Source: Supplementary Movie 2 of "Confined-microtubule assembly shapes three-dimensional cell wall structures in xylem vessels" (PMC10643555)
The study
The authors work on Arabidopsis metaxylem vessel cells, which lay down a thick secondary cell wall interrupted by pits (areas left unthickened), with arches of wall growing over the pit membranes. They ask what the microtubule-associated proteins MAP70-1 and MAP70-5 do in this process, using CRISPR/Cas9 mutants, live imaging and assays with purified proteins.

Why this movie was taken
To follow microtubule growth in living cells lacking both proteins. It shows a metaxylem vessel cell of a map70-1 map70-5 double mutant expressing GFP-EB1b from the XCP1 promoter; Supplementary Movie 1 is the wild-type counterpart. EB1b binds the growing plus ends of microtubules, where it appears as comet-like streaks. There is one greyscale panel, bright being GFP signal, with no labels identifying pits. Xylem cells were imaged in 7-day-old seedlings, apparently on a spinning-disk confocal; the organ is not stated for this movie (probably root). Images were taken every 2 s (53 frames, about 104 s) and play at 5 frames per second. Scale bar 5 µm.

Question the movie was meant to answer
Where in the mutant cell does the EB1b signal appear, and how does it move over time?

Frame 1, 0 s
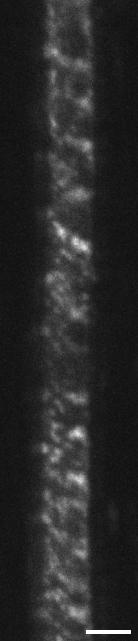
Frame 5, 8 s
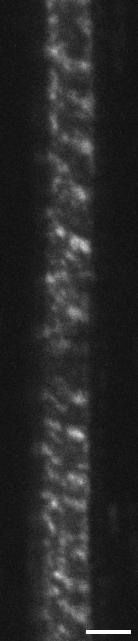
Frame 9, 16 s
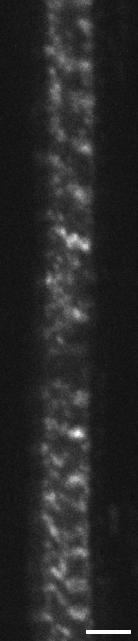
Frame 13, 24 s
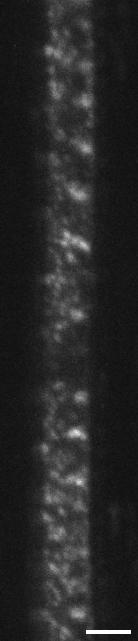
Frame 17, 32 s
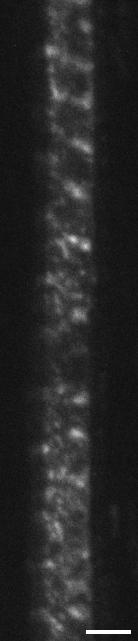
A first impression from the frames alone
Comets move at about half the speed seen in the single wild-type counterpart. The notes measured about 3.5-4.5 µm/min here against 8-9 µm/min in the wild-type movie, with similar oblique paths and in both directions. If general, MAP70-1/5 would support plus-end elongation as well as array layout. Equal speeds in both halves of this cell argue against a purely local cause. Cell stage, temperature, EB1b dose or a wrong frame interval could each explain it.

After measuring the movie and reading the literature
Slower growing-tip movement in one mutant vessel cell
In the single published movie of a vessel cell lacking two microtubule proteins, growing microtubule tips move about 0.4 times as fast as in the single normal-cell movie, but with one cell each and no independent check of the clock, the cause cannot be pinned on the missing proteins.

The tests that would establish a cause cannot be run here: there are no time stamps, replicate cells, rescue line or imaging temperature. What follows compares one mutant cell with one wild-type cell.

EB1b marks growing microtubule tips, so comet speed reports growth speed. The first reader saw half-speed comets in the map70-1 map70-5 vessel cell. The pixels agree. Directed comets move at a median 4.1 µm/min in the mutant (n=142 tracks) and 9.7 in wild type (n=92), with nearly separate distributions. All twelve linking settings show the gap. Frame-shuffled detections yield almost no long tracks, and synthetic comets are read back correctly with the wider linker. A tracking-free correlation analysis agrees, and striding the mutant movie does not raise its speed. Frames are not duplicated and drift is small. The slowing is the same at both ends of the cell, in both directions and through time. Shorter tracks, which include more false links, overlap more.

The role of MAP70 is untested. A uniform factor is what a role in elongation would predict, but also what a different true frame interval, temperature or cell state would give. Comet shape offers a partial internal clock: if EB1 leaves the lattice at a fixed rate, slow tips should carry shorter comets. In the mutant they are at least as long (excess 0.35-0.44 against roughly 0.25-0.35 µm). That leans towards unequal timing, but comets sit near the optical blur, one setting gave equal lengths, and length barely tracks speed within either movie. From general knowledge, about 4 µm/min is ordinary for Arabidopsis and nearly 10 is fast; I could not confirm this from the papers opened.

The paper states 2 s for both movies and analyses where comets go, not how fast. Fig. 3g's mutant strip matches, by eye, frames 43-53 of this movie, so it is not a second cell. Its comet runs at about 7 µm/min, and the printed arrowheads suggest a ratio nearer 0.8 (rough), which counts against a wide gap at that pit. No speed was found in the text, figure or supplement passages read. The nearest printed parallel is slower growth in icr2 mutants, in another microtubule-associated protein affecting pits.

I conclude that the speed difference is real in these two files and apparently unreported, but its cause is undetermined. A recording- or cell-level cause is more likely than loss of MAP70 (about 15%). Original time stamps would settle the cheapest rival.

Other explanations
1. Loss of MAP70-1/5 slows plus-end growth: about 15-20%. For: large, whole-cell difference. Against: 1 cell per genotype, no rescue; comets not shorter; MAP70-5 concentrates at pit-arch ends, yet dim off-pit sites are slow too (4.4 against 10.1 µm/min). The in vitro passages I read describe preformed or taxol-stabilised microtubules, which do not test growth.
2. Mistaken pixel scale: <5%. Both bars 45 px; transverse comet widths match (mostly 4.5 px in both).
3. Tracking bias from density or static pit bands: <3%. Synthetic, shuffled, strided and tracking-free tests speak against it. Bright pit sites are modestly slower in both movies (3.9 vs 4.4; 8.1 vs 10.1 µm/min), too little to make the gap.
4. Frame averaging or duplicated frames in the mutant movie: excluded.
5. GFP-EB1b dose: not testable, display scaling unknown.

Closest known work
- PMC9845754 (opened by passages), nearest: icr2 mutants, in a microtubule-associated protein that affects metaxylem pits, have significantly slower microtubule growth. Differs in gene, and measured in root epidermis and root hairs. Left as new: a possible slowing in a map70-1 map70-5 metaxylem cell, seen in 1 cell.
- PMC10643555 (source; opened by passages): same movies, EB1b paths; no speed comparison found.
- PMC6124560 (opened by passages): eb1a eb1b double mutant, growth and shrinkage rates unchanged, 2 s imaging; different genes.
- PMC8827652 (opened by passages): map70-5 loses differential microtubule organisation in endodermis; no growth rate in the passages found.
- PMC5288973, PMC5552743, PMC7843992 (searched inside): no usable growth-rate figure.
- From memory only, not opened: Korolev et al. 2007, MAP70-5 lengthening microtubules in vitro. A lead, not a test.

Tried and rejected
- Drift, duplicated frames, temporal averaging: rejected.
- Linking bias: rejected by synthetic comets, shuffled frames and striding.
- Local or pit-only slowing: rejected; same in all quarters and at dim sites.
- Comet length as an internal clock: leans towards a timing mismatch but too close to the blur limit to decide; one setting gave equal lengths.
- Fig. 3g as an independent cell: rejected; by eye it is frames 43-53 of this movie.
- Bleaching as a clock: not usable, because it scales with exposures, not elapsed time (inference).
- Literature speed benchmark: no number obtained from the papers opened.

